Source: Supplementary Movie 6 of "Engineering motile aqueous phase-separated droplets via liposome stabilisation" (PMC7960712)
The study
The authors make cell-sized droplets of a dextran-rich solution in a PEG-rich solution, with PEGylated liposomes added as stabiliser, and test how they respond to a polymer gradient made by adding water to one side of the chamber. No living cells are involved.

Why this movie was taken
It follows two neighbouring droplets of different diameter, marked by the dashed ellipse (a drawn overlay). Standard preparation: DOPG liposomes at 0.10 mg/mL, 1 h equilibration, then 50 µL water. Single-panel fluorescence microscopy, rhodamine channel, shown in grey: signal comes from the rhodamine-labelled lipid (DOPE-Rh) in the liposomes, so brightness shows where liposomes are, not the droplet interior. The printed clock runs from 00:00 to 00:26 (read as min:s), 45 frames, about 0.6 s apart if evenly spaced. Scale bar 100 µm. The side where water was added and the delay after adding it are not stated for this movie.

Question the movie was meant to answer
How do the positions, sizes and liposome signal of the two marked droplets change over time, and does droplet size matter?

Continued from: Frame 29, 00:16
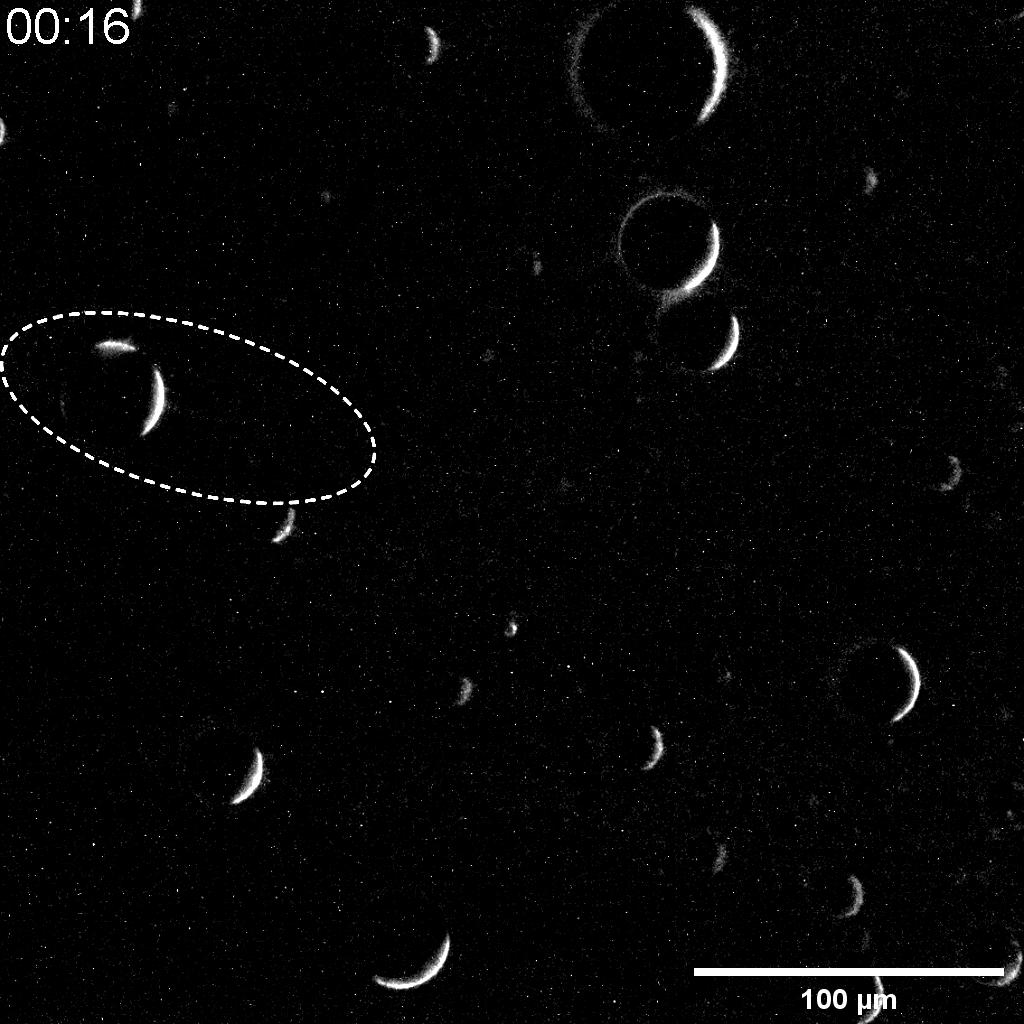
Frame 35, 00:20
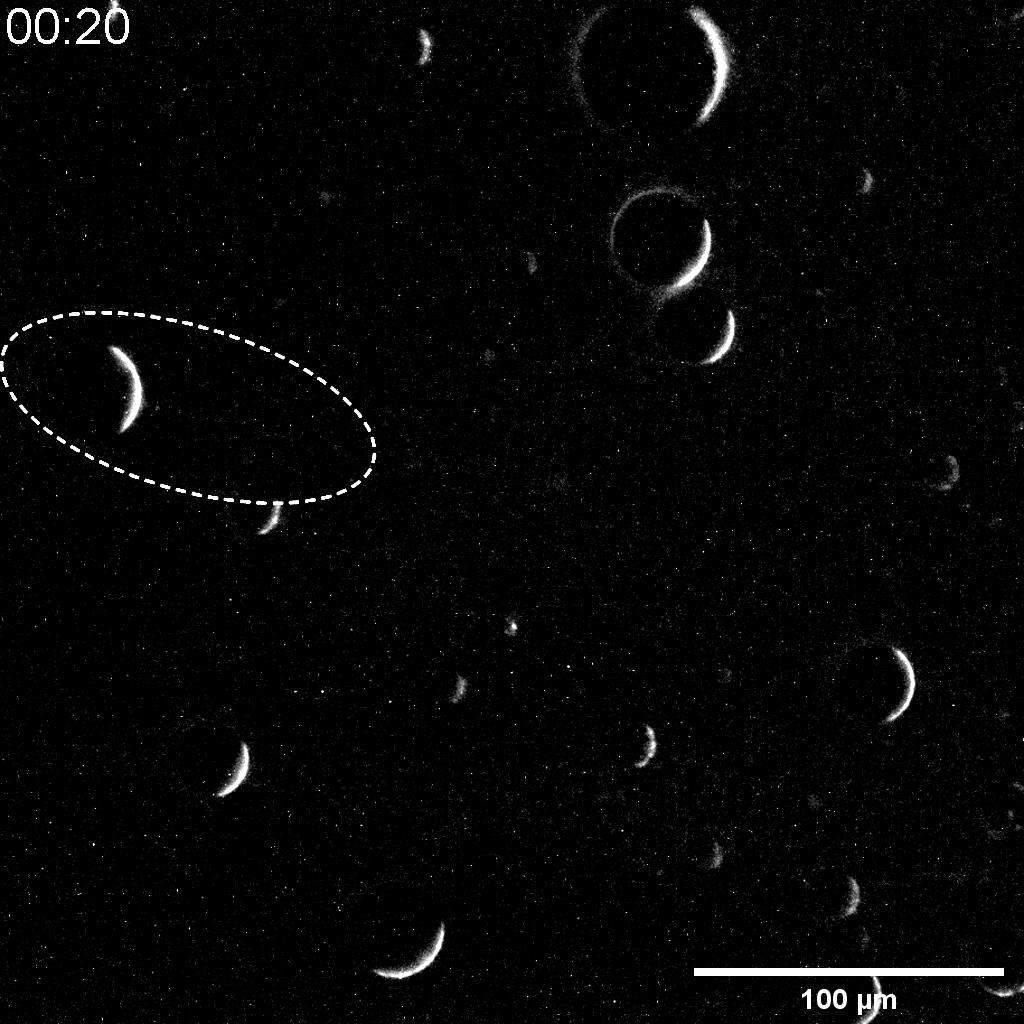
The merged droplet has repolarised and is regaining its propulsion. The former leader's liposome patch slides roughly 12 µm rearward relative to the droplet and meets the follower's cap at about 00:18-00:19, leaving one smooth DOPE-Rh arc facing the shared rear direction. The forward remnant is no longer visible, swept away or too dim to see. The arc, about 33 µm long, roughly equals the two pieces added together and still fits a circle 33-34 µm across. The liposomes have therefore probably pooled at the surface without much compression or loss, as rearward Marangoni flow would produce.

The rear advances about 7 µm in 3.6 s, speeding up from roughly 1.3 to 2.5 µm/s as the arc joins, while the small droplet behind covers about 5 µm. This supports temporary masking of propulsion during reorganisation. The merged droplet now outruns that smaller neighbour but has not reached the follower's earlier 3.5 µm/s, so greater size alone does not guarantee greater speed.

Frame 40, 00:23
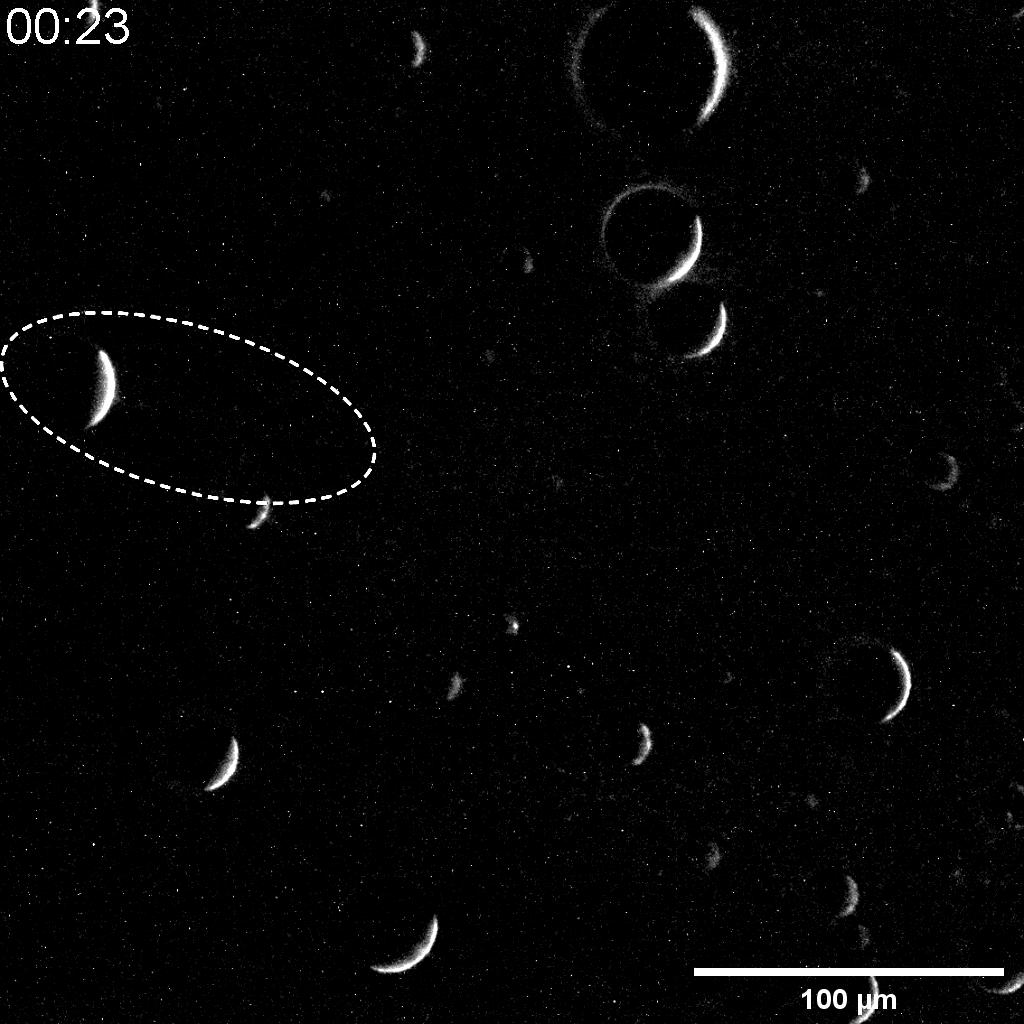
The merged droplet now propels itself steadily while its liposomes pack into a tighter rear cap. Its rear advances about 9 µm in roughly 3 s, near 3 µm/s, whereas the small droplet behind covers only about 4 µm. This faster recovery again fits propulsion rising with radius, but the droplet remains slightly below the follower's earlier 3.5 µm/s. A droplet with about the same diameter as the former follower, well to the side, covers only about 4 µm, and the largest again barely moves, so position or wall drag still matters.

The DOPE-Rh arc shortens from about 33 to 29 µm and thickens, with a diffuse inner edge, while its total signal stays the same. The end supplied by the former leader slides farthest rearward, turning the cap toward its neighbours' orientation. My earlier reading of little compression applied only to the initial joining: continued Marangoni flow is probably crowding or stacking liposomes at the rear, although spreading above or below focus could also thicken the arc. No new shed trail is clear.

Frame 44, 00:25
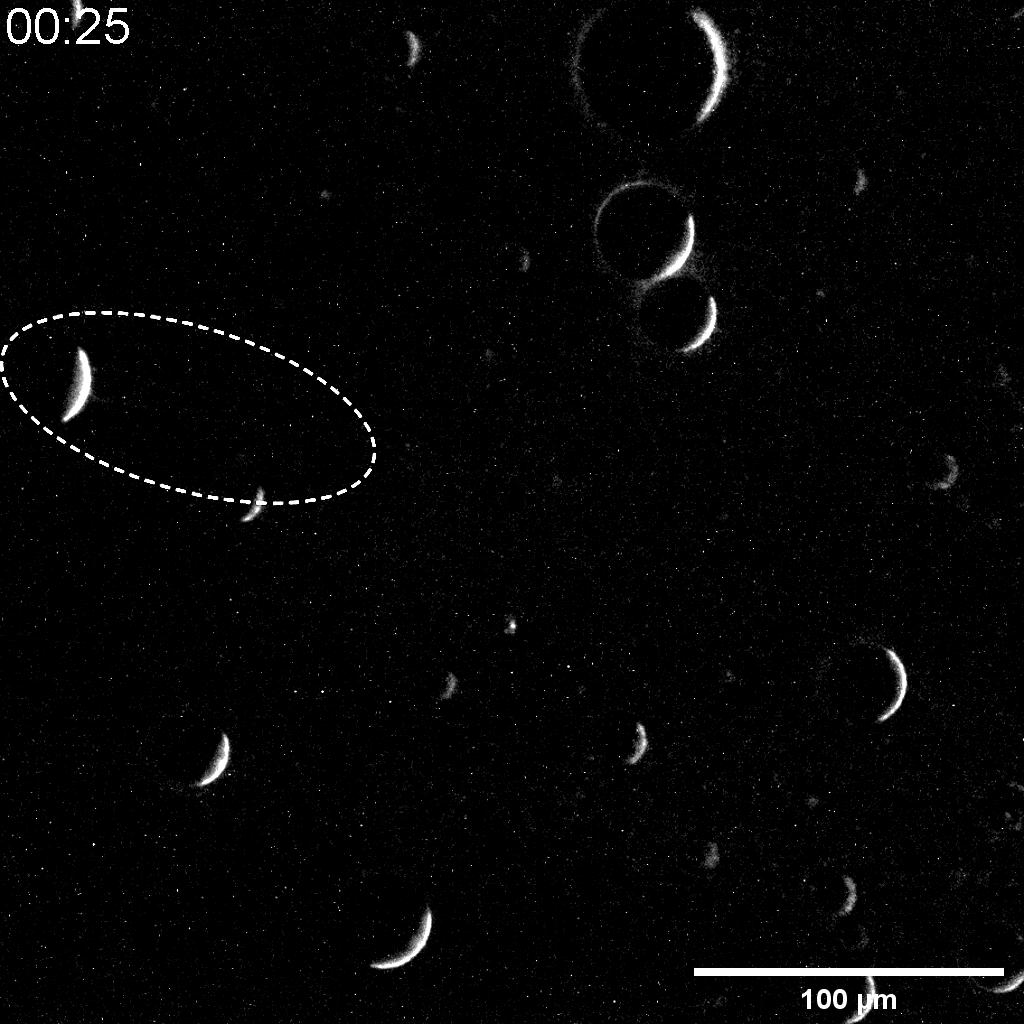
The merged droplet has nearly regained the former follower's speed, with propulsion and rear polarity now re-established together. Its liposome cap advances about 8 µm in roughly 2.4 s, near 3.3 µm/s, against about 3 in the last interval and 3.5 for the follower before fusion. The small droplet behind covers only about 3 µm, so the gap widens, as expected if speed rises with radius. The largest droplet still barely moves, so local gradient or wall drag limits any simple size rule.

The DOPE-Rh cap shortens slightly more, its end-to-end span falling from about 25.5 to 24.5 µm, and tilts a few degrees further toward its neighbours' orientation. Rearward Marangoni flow is probably still packing and centring the liposomes, but the changes are now small, suggesting a near-steady state. The cap stays bright, with no clear liposome loss.

The touching droplets elsewhere still travel together unfused, with DOPE-Rh at their contact, perhaps because liposomes there protect the interface.

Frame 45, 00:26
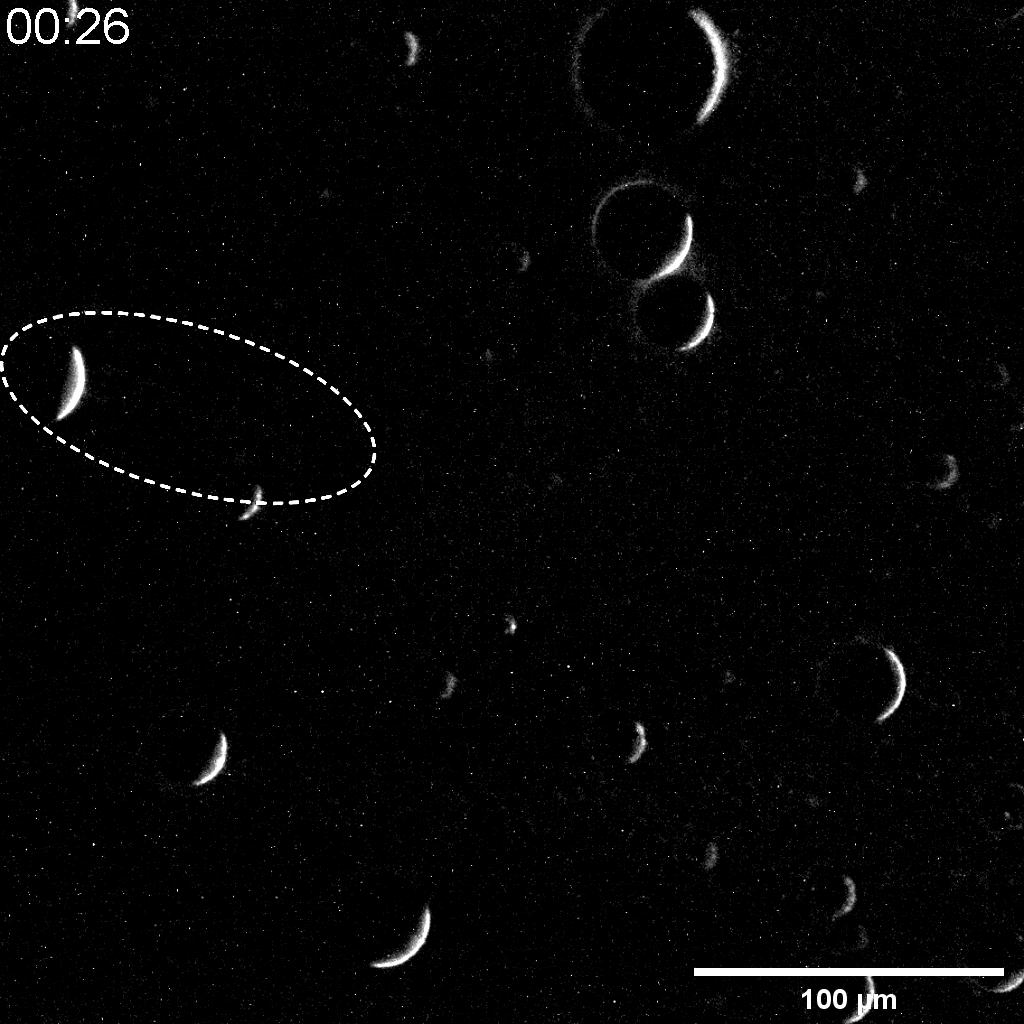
The merged droplet is still propelling itself at a steady pace, with its liposomes held at the rear. In one frame, about 0.6 s, its cap advances roughly 2 µm, or about 3.3 µm/s, unchanged from the last interval, and the DOPE-Rh cap keeps its span of about 24-25 µm, tilt and brightness. This supports the near-steady state suggested before: rearward surface flow probably now balances whatever resists further packing of the liposomes.

The smaller droplet behind moves only about 0.8 µm. Size is again not enough, because a droplet about 26 µm across well to the side, with a cap about as long as the follower's was before fusion, also moves under 1 µm.

Overall, the larger follower, about 30 µm across, caught its slower partner, fused with it, and the product, about 34 µm across, repolarised within about 10 s. The volumes then imply a leader of about 21-23 µm. That fits size-dependent Marangoni propulsion, but local gradient, bulk flow and wall drag remain unseparated.

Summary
Each droplet is a dextran-rich compartment in a PEG-rich solution, with liposomes at its interface. PEG-dextran interfacial tension falls as the polymers are diluted toward the critical point (PMC6465328), so the gradient probably makes tension uneven, driving Marangoni flow that sweeps liposomes to the rear and propels the droplet. From 00:00 the DOPE-Rh caps already share one orientation, and the droplets move away from them.

In the marked pair, the follower moved at about 2.7-3.9 µm/s and the leader at about 1.8-2.7 µm/s, so cap spacing fell from 43 to 29 µm. The leader sped up as the two came into near contact. At about 00:13 the droplets almost certainly coalesced: the leader's cap broke open and the follower's cap jumped forward within about 0.6 s. The rear then stalled for about 2 s while the leader's liposomes slid briefly forward; these then reversed and joined the follower's cap by 00:18-00:19. From 00:20 to 00:26 the cap shortened and realigned with its neighbours', while its speed recovered to about 3.3 µm/s. A second pair off to the side also fused, at about 00:10. Cap behaviour fits Marangoni flow, but no frame shows the flow itself.

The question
The movie answers this partly. Positions are clear: both droplets migrate, the follower catches the leader (00:00, 00:06), they fuse (00:13), and one droplet continues (00:20, 00:26). Liposome signal is also clear: two rear caps are disrupted, then become one longer cap. Sizes can be estimated: the follower's faint rim fits about 30 µm, the merged droplet about 34 µm, and volume and cap curvature give the leader about 21-23 µm. Neither droplet visibly changes size before fusion. Speeds generally fall toward the trailing side of the field, yet the larger follower outruns the leader ahead of it, so diameter does seem to matter locally. Across the field position matters more: droplets of about 26 and 28 µm well to the side move at only 1.2-1.4 µm/s, and the largest barely moves. Local gradient, wall drag and bulk flow remain unseparated.

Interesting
1. Similar size, different speed. A rimmed droplet about 32 µm wide averages only about 0.9 µm/s, against 3.3 for the merged droplet. In the authors' Supplementary Movie 1, the largest droplet barely moves while liposomes cover most of its surface, then overtakes smaller ones at roughly 8-9 µm/s once they have gathered in a rear cap. Large slow droplets here may likewise be at an earlier stage, or the gradient may be weaker there. The difference is clear, the cause uncertain. Tracer beads and a polymer-gradient dye would help separate these.

2. Contact does not always cause fusion. Two touching droplets stay separate to 00:26 with DOPE-Rh near their contact, while the marked pair fuses after about 2 s of near contact. Residual liposomes may protect them, although the leader's capped rear did not prevent fusion, so contact geometry may matter too. I am moderately confident. Varying liposome dose and imaging contacts in 3D would test this.

3. Polarity recovers about 6 s after fusion, and propulsion recovers alongside it. The leader's liposomes first move forward, probably with shape relaxation, then rearward, as Marangoni flow predicts. Liposomes therefore stay mobile on the interface, and repolarisation may limit propulsion. The timing is fairly secure, causality is not. Fusing droplets with differently labelled liposomes, with and without a gradient, would separate Marangoni transport from shape relaxation.

